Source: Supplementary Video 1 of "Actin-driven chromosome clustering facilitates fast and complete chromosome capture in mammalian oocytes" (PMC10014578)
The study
The authors film and fix human and pig oocytes around nuclear envelope breakdown (NEBD), and ask how chromosomes behave between NEBD and spindle assembly and what role the cytoskeleton plays.

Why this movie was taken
It is part of the basic description of untreated, live human oocytes, donated as immature by fertility patients. Magenta is H2B-mRFP1 (chromosomes); green is EGFP-MAP4 (microtubules). There are two parts, one oocyte each: in Part I the chromosomes are distributed through the nucleus at NEBD; in Part II they are already gathered around the nucleolus before NEBD. Each frame is a confocal projection of five sections, 5 µm apart. The clock shows hours:minutes, with 00:00 at NEBD; the frame interval is not stated. Labels and arrowheads were added by the authors. Spots in the cytoplasm are autofluorescent, probably lipofuscin granules. Scale bar 10 µm.

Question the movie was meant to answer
Where are the chromosomes and microtubules at and after NEBD, how does their arrangement change over time if at all, and does this depend on the starting arrangement?

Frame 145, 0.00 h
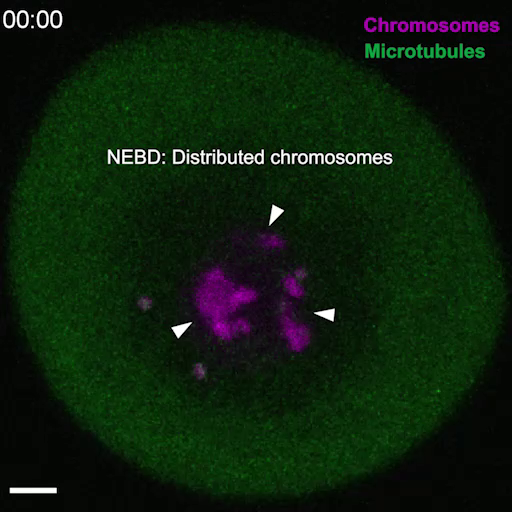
This is a fully grown human oocyte, roughly 100 µm across, leaving its long prophase arrest and resuming meiosis I. Its 23 bivalents, marked by H2B-mRFP1, lie in a large nucleus. At NEBD the envelope opens, exposing them to the cytoplasm, where they must eventually be captured by a spindle. Oocytes lack centriole-containing centrosomes, and other work shows that human oocytes build their spindle slowly, over many hours. That leaves a problem: chromosomes spread through so large a nuclear volume could be lost unless something gathers or holds them before microtubules can. The movie tests whether they come together, and whether EGFP-MAP4-labelled microtubules are present when they do. Actin is unlabelled, so any part it plays will be invisible here.

At NEBD the bivalents are still dispersed: one large group sits opposite several smaller ones, spread over about 20–25 µm with chromosome-poor space between. They are condensed but crowded, so individual bivalents cannot be counted. MAP4 is diffuse in the cytoplasm and weak in and around the nuclear region, with no visible aster, fibres or spindle touching the chromosomes. The former nucleus has probably not yet mixed fully with cytoplasm, though sparse, fine microtubules could escape detection. The isolated cytoplasmic spots are probably lipofuscin, not stray chromosomes.

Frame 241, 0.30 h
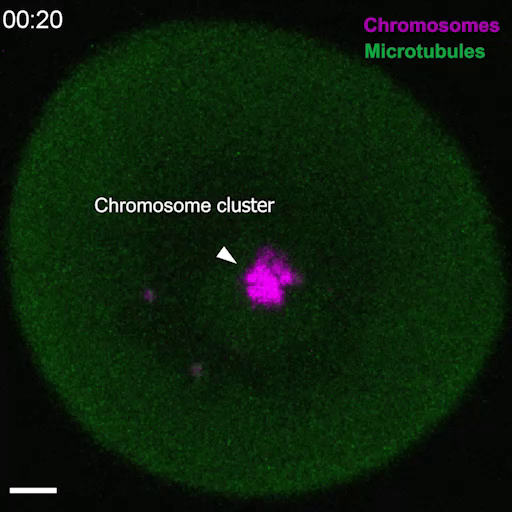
The oocyte gathers its scattered bivalents into one compact cluster within 20 minutes of NEBD, long before human spindles normally form. Most of the convergence falls in the second ten minutes: at 00:10 the bivalents are sharper and more separate but still ring the former nuclear space, about 25 µm across, whereas by 00:20 they fill roughly 12 µm. Some must have travelled 10–15 µm, over 1 µm/min. The lipofuscin granules shift only a few micrometres, so the whole cytoplasm is not simply flowing inward.

MAP4 shows no aster, bundle or spindle at the cluster. By 00:20 it instead fills a rounded area 20–25 µm across, about the size of the former nucleus, beside and around the cluster and roughly a third brighter than the central cytoplasm. This is probably the old nuclear space, now open to soluble MAP4 but still free of organelles; pig oocytes filmed for the same study keep such a bounded, organelle-free region after NEBD. A conventional spindle is therefore unlikely to be pulling the chromosomes together. A contracting actin network is a plausible guess, since actin collects chromosomes in starfish oocytes [PMC6080919], but sparse microtubules or collapsing envelope remnants are not excluded. Clustering probably keeps bivalents within reach of the later spindle.

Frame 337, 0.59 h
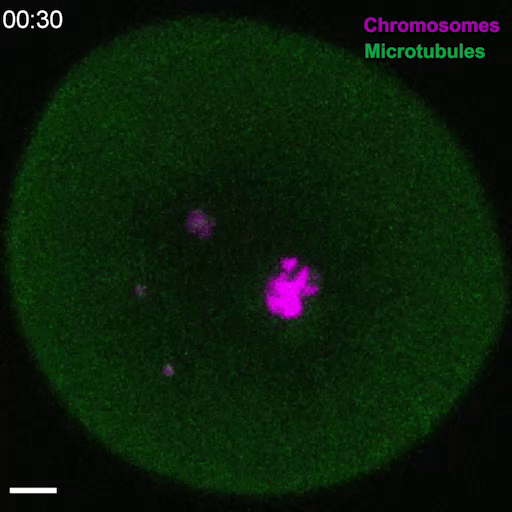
The oocyte keeps its bivalents gathered once they have met: ten minutes later they still form one cluster, about 12 by 13 µm, barely smaller than before. The fast convergence has therefore largely ended. The cluster is not a fused mass, because a few condensed bivalents now stand out along one edge, though a change in focal depth could contribute to that.

The cluster has shifted about 5 µm as a unit while two lipofuscin granules moved roughly 2–6 µm the other way. The bivalents are probably linked or confined together, then carried by local cytoplasmic movement or a network pulling unevenly.

MAP4 still shows no aster or spindle fibres. The MAP4-rich area has shrunk from over 20 µm to a haze about 8 µm wide along one side of the cluster, so organelles are probably flowing back into the old nuclear space. Holding the cluster, like forming it, thus needs no visible spindle, though fine microtubules could escape detection. A dim, larger body now in view carries both signals, so it is more likely a lipofuscin granule entering the imaged sections than a lost bivalent.

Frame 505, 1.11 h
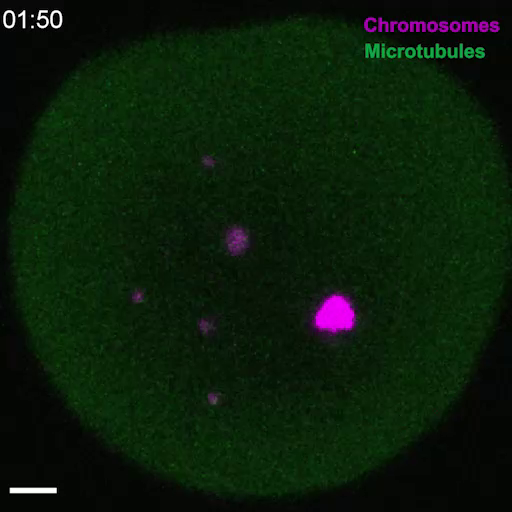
The oocyte packs its bivalents more tightly, after a looser phase in which they stayed together but kept rearranging. By 00:50 separate clumps with gaps are visible, and the cluster stays irregular and lobed until 01:20; by 01:50 it is a single dense mass about 8–9 µm across, down from 11–13 µm. This second, slower compaction suggests a persistent inward force or confinement, though rotation of the cluster and signal saturation could exaggerate the tightness.

MAP4 still shows no aster or fibres around it. The haze beside the cluster is brightest at 00:40, about twice the surrounding level, weakens at 00:50 and is gone by about 01:10. It is probably the last of the organelle-free nuclear space, though a short-lived patch of microtubules is possible. One tiny MAP4 speck within the cluster at 00:50 does not recur. In earlier work [PMC7925012], human oocytes formed a small aster within the chromosomes only 4–5 h after NEBD. Yet a human oocyte fixed about 1 h after NEBD in this study has microtubules wrapped around its cluster. Such a thin shell could go undetected here, and bright H2B hides weak MAP4 inside the mass, so microtubules could contribute to the confinement.

The cluster moves about 11 µm, but two granules move 9–11 µm the same way, so cytoplasmic or whole-cell drift probably explains most of that. The larger dim body never joins the bivalents, supporting its identity as lipofuscin.

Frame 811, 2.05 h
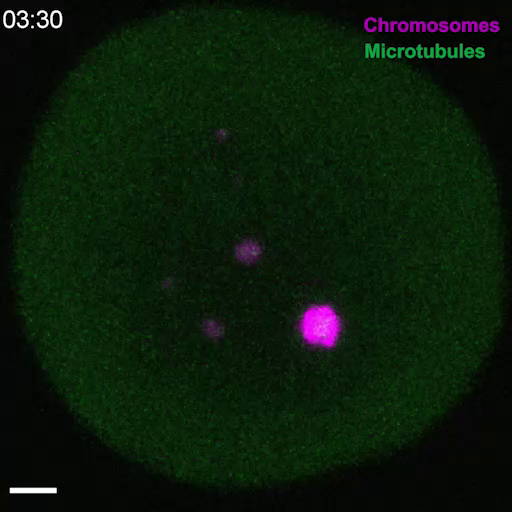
The oocyte now begins building its spindle inside the gathered chromosomes, about three hours after the bivalents came together. MAP4 creeps up within the mass from about 02:30, forms faint patches in its interior by 03:10, is clear at 03:20, where the authors mark spindle onset, and persists at 03:30. Similarly saturated H2B signal lacked it earlier, so bleed-through alone is unlikely; saturated H2B also hides weak MAP4, so the first microtubules may be older still. No fibres, poles or distant asters are visible, so the microtubules probably start at or among the chromosomes; in other work, human oocytes rely on chromatin-made Ran-GTP [PMC7925012] and kinetochore-associated nucleators [PMC11749342].

The bivalents are still not locked in place: the mass is lobed again at 02:10 and 02:30, with bivalents protruding, then rounds to about 9 µm by 02:50. Early microtubules may help this rounding, but rotation could contribute. The order of events, clustering first and detectable spindle microtubules later, supports gathering as preparation for efficient capture, though it does not identify the force.

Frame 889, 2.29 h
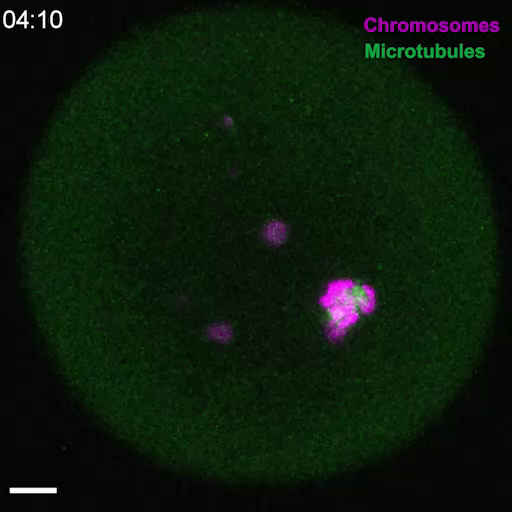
The oocyte's young spindle microtubules now grow among the bivalents, and the chromosome mass opens around them. From a rounded mass about 9 µm across at 03:30, it elongates at 03:40 with MAP4 clearer in its interior. By 03:50 MAP4 forms one continuous band about 12 µm long, brightest near its two ends, and its total signal has roughly tripled in 20 minutes. At 04:00 the mass is a hooked shape about 14–15 µm across, with bivalents flanking the bright ends. At 04:10 one end is brighter, in a gap between the main mass and a side group, while the other is less distinct and the nearby chromosomes dimmer, perhaps because they have left focus.

Growing microtubules and motors probably push bivalents outward and begin sorting them, although rotation could also reveal a shape hidden earlier. This weakens my suggestion that early microtubules helped the mass round up. The bright ends are not yet two poles: no fibres converge on them and no stable axis is set. The bivalents loosen but stay together, so gathering has left them all close to the assembling spindle.

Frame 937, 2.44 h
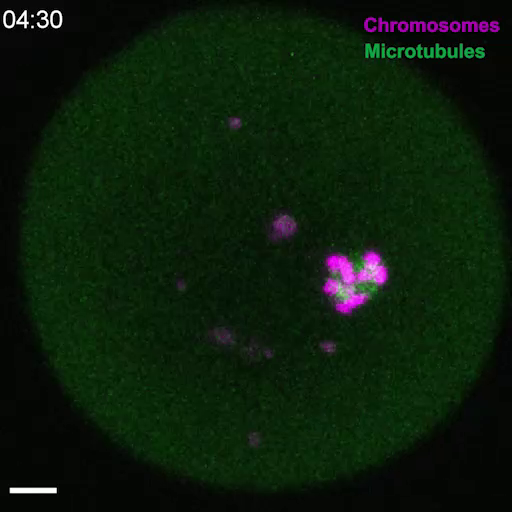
The oocyte's young spindle spreads between the bivalents, which separate into distinct clumps around its microtubules. By 04:20 MAP4 fills gaps at three or so places in the chromosome mass, and at 04:30 these form a connected interior with bivalents mostly outside, one notch opening between two groups. Total MAP4 hardly changes while the area it occupies grows by about a third, so the microtubules now spread and rearrange more than they increase. The outline stays about 14–15 µm across, so the set mainly opens internally. This strengthens the idea that microtubules and chromosome-bound motors push bivalents outward, although some of the change could be rotation. Several MAP4-rich regions with no converging fibres fit an apolar or multipolar early spindle; in other work, human oocytes build a rounded aster first and often show apolar or multipolar spindles later [PMC7925012].

The cluster moves about 6 µm while nearby granules move only 1–2 µm, so drift explains little of this; reshaping and local forces probably contribute. A dim body appears beside the cluster, as do others elsewhere. It carries signal in the MAP4 channel as well as the H2B channel, as the granules do, so it is very probably lipofuscin and not an escaped bivalent.

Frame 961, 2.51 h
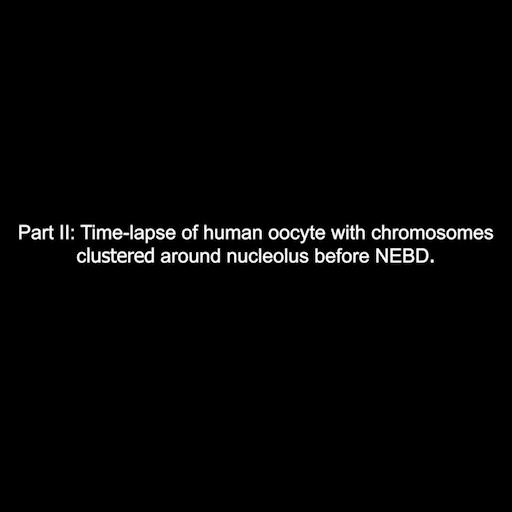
The first oocyte shows no further change: its record ends at 04:30 with the bivalents together around a spindle that has no visible poles or axis, so this movie does not show whether it became bipolar.

The second part turns to a different oocyte, whose chromosomes had already gathered around the nucleolus before NEBD. In other work, this arrangement is typical of fully grown, transcriptionally silent oocytes. It removes most of the long-range travel, but when the envelope opens and the nucleolus disassembles, the bivalents could lose whatever anchors them there and scatter. If they stay together or tighten before MAP4 appears among them, the oocyte probably holds or gathers its chromosomes whatever their starting layout. If they disperse first, the nucleolus was probably the main tether. With only one oocyte per arrangement, differences in timing will be suggestive only.

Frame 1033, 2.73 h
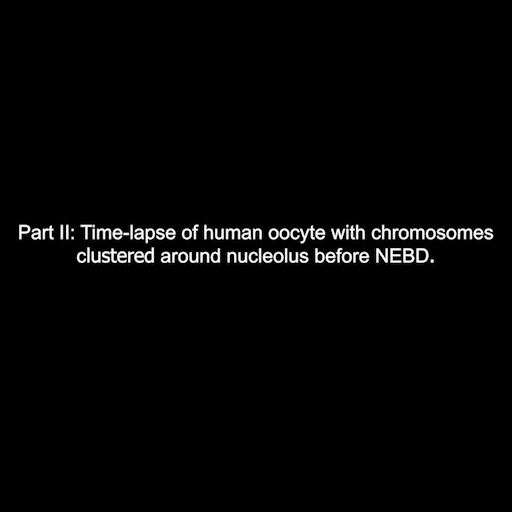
The second oocyte has not yet come into view: only the title introducing it is shown, so this interval adds no evidence about its chromosomes or microtubules and elapsed movie time here is not time in the cell. Whether its bivalents hold together once the envelope opens and the nucleolus disassembles therefore remains open, and the first oocyte's sequence, with gathering hours before detectable MAP4 among the chromosomes, is still the only one observed.

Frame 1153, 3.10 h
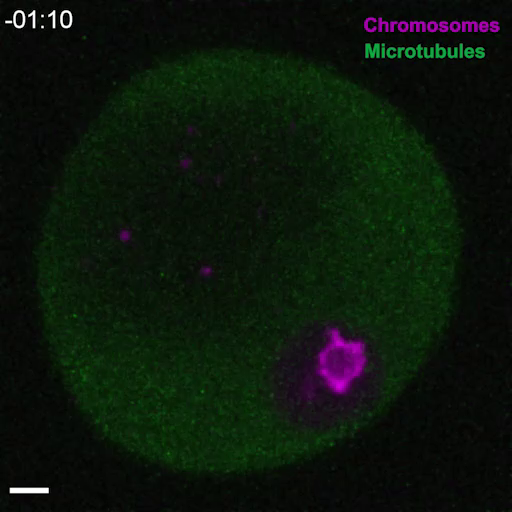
The second oocyte still has an intact nucleus. Its nuclear space, about 28 µm across and close to the cortex, excludes MAP4 and holds a faint haze of H2B, probably a free pool not bound to chromosomes. Inside, chromatin is wrapped around the nucleolus instead of spread across the nucleus: by −01:10 it forms a nearly closed ring with short protrusions, enclosing a core about 8 µm wide. Gathering here thus exists before NEBD and must rest on attachment to the nucleolus, with no MAP4 structure inside.

The chromatin is not static. At −01:20 bright clumps sit apart, one to the side of the rest, then the ring reappears ten minutes later, slightly off-centre. Rotation of the nucleolus and nucleus through the imaged sections explains this more easily than chromosomes leaving and returning. A dim patch beside the ring may be out-of-focus chromatin, so complete gathering is not proven. Cytoplasmic MAP4 shows no asters.

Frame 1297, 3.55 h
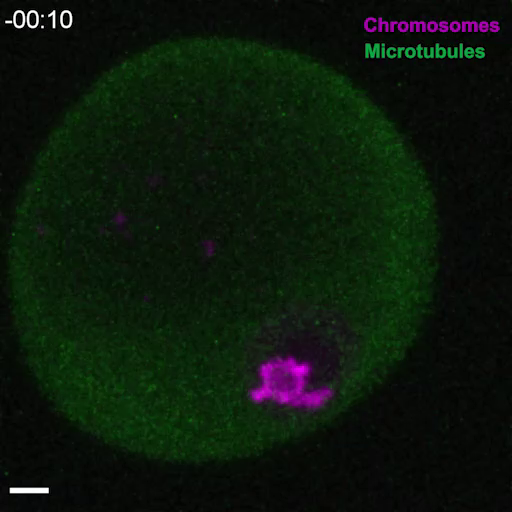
The second oocyte is condensing its chromatin ahead of NEBD while most of it stays on the nucleolus. The smooth ring at −01:10 becomes a knobbly collar around a core still about 7 µm wide at −00:10, as expected when bivalents condense and become distinct. The dim patch beside the earlier ring was probably chromatin out of focus, since a bright clump lies there, touching the ring, at −01:00. Clumps extend again from −00:30, giving a span of about 20 µm, so gathering is incomplete; changing views could explain some of this.

The collar stays within about 4 µm of the nuclear centre from −01:00 to −00:20, while the nucleus itself is carried along beneath the cortex. By −00:10 the collar sits about 6 µm off centre, toward the cortical side. Nucleolar movement or nuclear rotation could do this; in mouse oocytes, the activity of actin-coated vesicles moves and centres the nucleus [PMC7054987].

From −00:20 the nuclear border blurs and faint MAP4 mottles its periphery. The nuclear H2B haze keeps its level, however, and the space stays MAP4-poor, so the envelope is probably still largely intact and its curved edge overlaps cytoplasm in projection. No microtubule structure touches the chromosomes.

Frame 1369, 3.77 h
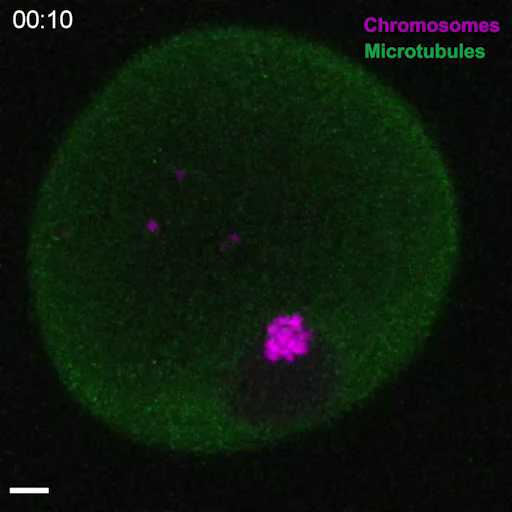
The second oocyte draws its bivalents into a compact cluster as the envelope opens, instead of letting them scatter. The span falls from about 21 µm at −00:10 to 16–17 µm at NEBD and 12–13 µm at 00:10, as the outlying clumps join the main group. The 7 µm core fills with bivalents and is no longer distinct, so the nucleolus is probably dissolving. It is therefore unlikely to be the only tether, though rotation could hide a protruding clump.

Between 00:00 and 00:10 the cluster travels about 12 µm away from the cortex, to the inner side of the former nucleus, while lipofuscin granules move only 1–2 µm. A local force, possibly contracting actin or collapsing envelope remnants, is more likely than cell drift. The nuclear H2B haze fades, consistent with mixing, but the pocket stays MAP4-poor. MAP4 shows no aster or fibres, so early gathering without a visible spindle occurs from both starting layouts.

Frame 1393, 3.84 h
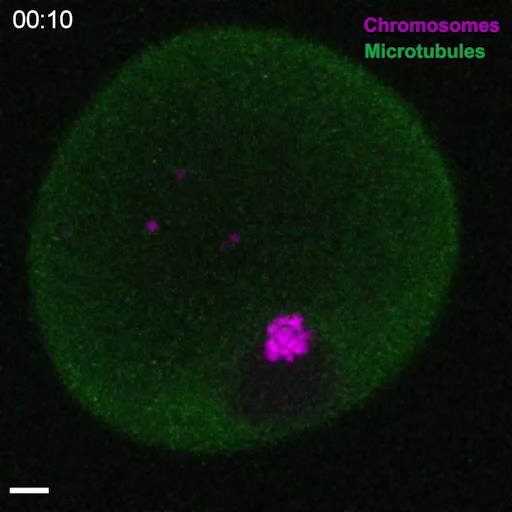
The second oocyte shows no biological change here: its clock stays at 00:10, so this is the same moment held on screen and it cannot tell us whether the cluster is stable.

The held view does show that the gathered bivalents are packed but not fused. Rounded, separately outlined bodies ring one or a few central ones within a cluster about 12 µm across. This is what one would expect if the perinucleolar collar had closed inward as the nucleolus dissolved, although stacked optical sections could also place bivalents over a remaining core. The cluster sits at the inner edge of the former nucleus, next to a MAP4-poor pocket that extends toward the cortex, so nuclear contents and cytoplasm have not fully mixed. No MAP4 aster or fibres touch the bivalents. Whether they stay together until a spindle forms is still open.

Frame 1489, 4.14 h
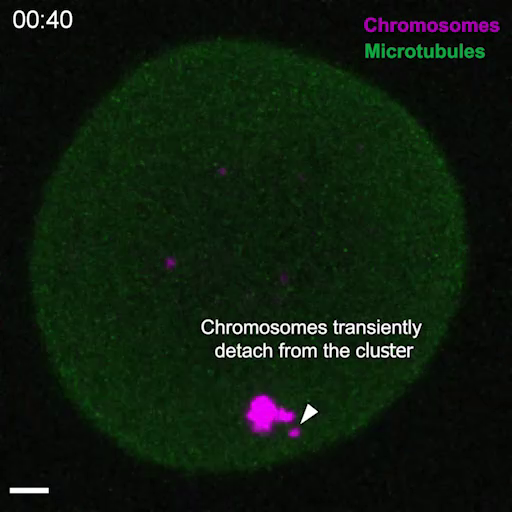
The second oocyte completes its gathering, then lets a few chromosomes come loose. By 00:20 the bivalents have packed from about 12 µm to 9–10 µm across, and the MAP4-poor pocket has vanished, so nuclear contents have largely mixed with cytoplasm. The cluster also moves about 14 µm back toward the cortex, into the former pocket, while granules shift 4–10 µm, so drift explains only part of it. The earlier inward travel was thus not lasting; collapse of the nuclear space or actin-driven flow may carry the cluster.

At 00:30 the cluster is still compact, with one small protrusion. By 00:40 a short arm extends from the same side, and just beyond it lies a separate, bright body, likely one or a few bivalents, 1–2 µm from the arm and about 8 µm from the centre of the group. The authors call this detachment transient, but no return is seen yet. No MAP4 fibres reach the stray body. Cohesion is therefore probably loose and perhaps disturbed by cytoplasmic movement, though a link outside the imaged sections is possible.

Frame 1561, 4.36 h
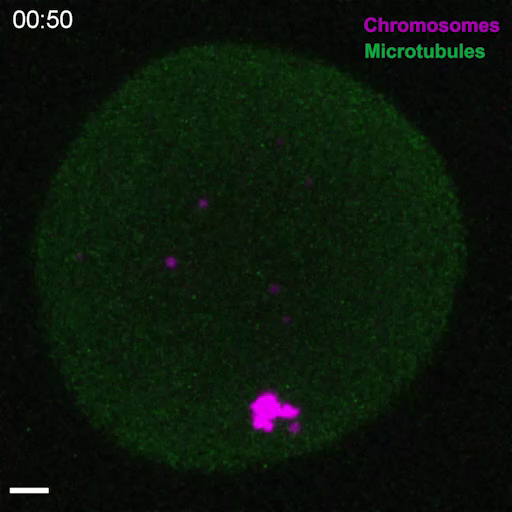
The second oocyte keeps its stray chromosome close without fully recovering it. Over these ten minutes, the body stays beside the arm of the cluster, and the gap between them narrows from roughly 1.5 µm to under 1 µm. The body is much dimmer at 00:50, probably because it has moved partly out of the imaged sections, so its true distance is uncertain. Its brightness now resembles a lipofuscin granule, but at 00:40 it was brighter than any of them, which favours a bivalent.

The main group also loosens: the arm broadens and a second lobe with a notch appears, although rotation could expose both. The bivalents therefore seem held together flexibly, not locked in a rigid mass. The cluster moves only 1–2 µm while some granules appear to shift several micrometres, so local flow may jostle the chromosomes unevenly. With no MAP4 fibres reaching the stray body or cluster, actin or a sticky chromosome surface could be restraining them, but neither is visible here.

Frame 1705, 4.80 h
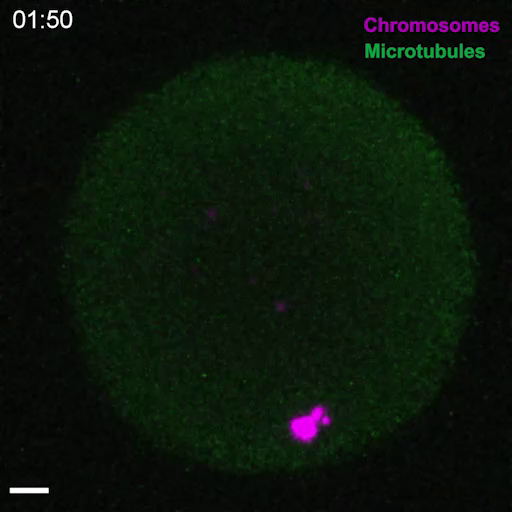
The second oocyte recovers its stray chromosome and compacts its main group, still without a visible spindle. By 01:00 the dim body touches the arm of the cluster, and at 01:10 it cannot be told apart from it. From 01:20 to 01:50 it reappears as a small knob beside the arm's tip, so it has rejoined the group's edge but has not been absorbed. It stays with the cluster throughout a shift of about 10 µm, roughly half of it drift of the whole cell, which makes a bivalent much likelier than lipofuscin.

Meanwhile the main mass loses its lobes and rounds to about 7 µm. The arm is almost pinched off at 01:20, then is broadly joined again by 01:40, although rotation could alter both views. The bivalents therefore probably sit under a continuing, flexible inward pull or sticky linkage. MAP4 shows no aster or fibres, so no spindle brings the stray back. Fine microtubules are not excluded, since a human oocyte fixed about 1 h after NEBD in this study has them wrapped around its cluster; actin is equally plausible and unseen.

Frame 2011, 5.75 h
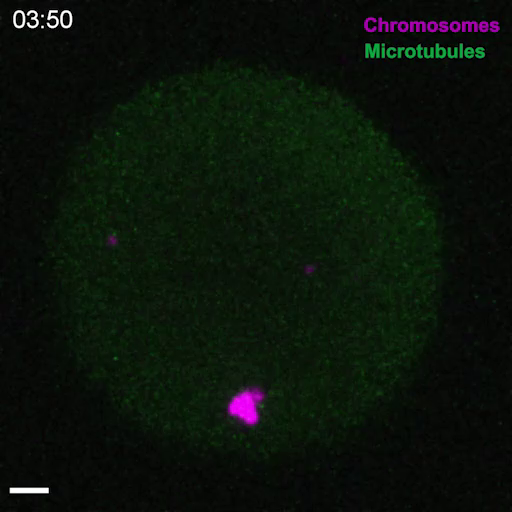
The second oocyte slowly draws its trailing bivalents back against the main group, still without a visible spindle almost four hours after NEBD. Between 02:10 and 03:00 the arm and former stray trail as a short chain beyond the 7–8 µm main mass, stretching the set to 13–14 µm. At 02:40–02:50 the chain is pinched off or separated by up to about 1 µm, yet it follows the mass as it moves, so it probably remains linked to it. By 03:10 the chain shortens; by 03:30 it sits against the mass, and at 03:50 the set is angular, about 9–10 µm across. Rotation could foreshorten the chain, but the earlier return suggests a persistent pull or stickiness.

The cluster moves about 15 µm, nearly half of it whole-cell drift, while granules move in differing directions, suggesting cytoplasmic flow or cell rotation. MAP4 forms no aster or fibres; a faint speckle in a notch at 03:50 is too weak to call spindle onset.

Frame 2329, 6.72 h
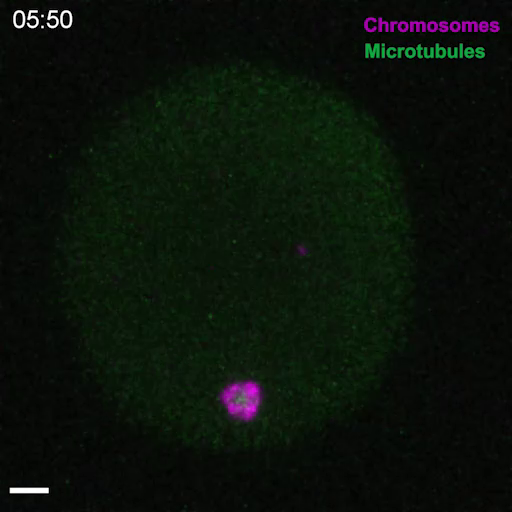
The second oocyte starts its spindle inside the gathered chromosomes, about five hours after NEBD. At 04:20 the bivalents form three touching lobes with the former trailing group back among them, so the strays are within reach when microtubules appear. Faint MAP4 is visible between the lobes from 04:20–04:30 and changes little until 05:00, where the authors mark onset; by 05:10 it fills a core about 3 µm wide. By 05:50 the brighter core is ringed by bivalents in a rounded set 10–11 µm across.

Microtubules probably start at or among the chromosomes, and growth plus chromosome-bound motors likely pushes bivalents outward, although rotation could contribute to the ring. No poles or axis are visible. Most of the cluster's movement follows whole-cell drift.

Both starting layouts thus lead to gathering well before detectable internal spindle assembly. Onset at 05:00 rather than 03:20 may be donor variation, since each layout has one oocyte; earlier work puts prominent assembly at 4–5 h [PMC7925012]. The faint 03:50 notch speckle may have been an early sign.

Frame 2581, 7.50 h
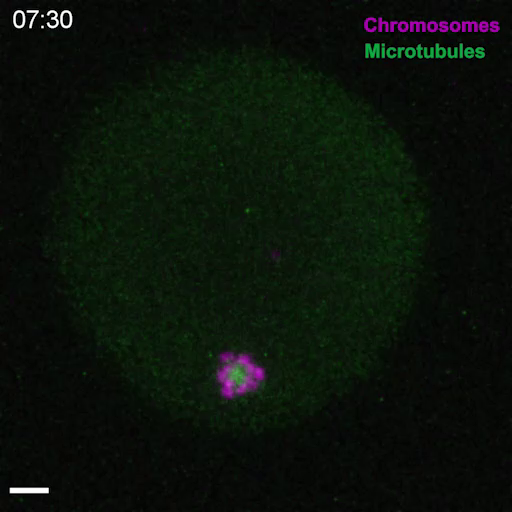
The second oocyte enlarges its young spindle from within, and its bivalents become arranged around a single microtubule core. MAP4 remains inside the chromosome set throughout. The set is still irregularly lobed at 06:00, forms a nearly closed ring by 06:40–06:50, then opens into a knobbly rosette about 12 µm across at 07:30, up from 10–11 µm. The core's MAP4 signal climbs steadily, about doubling between 06:00 and 07:20, and the core reaches about 4–5 µm wide, as bivalents stand out more separately at its edge.

Microtubule growth and chromosome-bound motors probably push the bivalents outward. The ring's persistence makes a chance rotated view less likely, but a projection cannot distinguish a shell from a belt seen end-on, so a hidden spindle axis is possible. No poles are visible. The first oocyte had several MAP4 foci instead of one core, which may reflect variation between oocytes or viewing angle. No bivalent is visibly left behind, so the earlier strays have probably joined the assembling spindle.

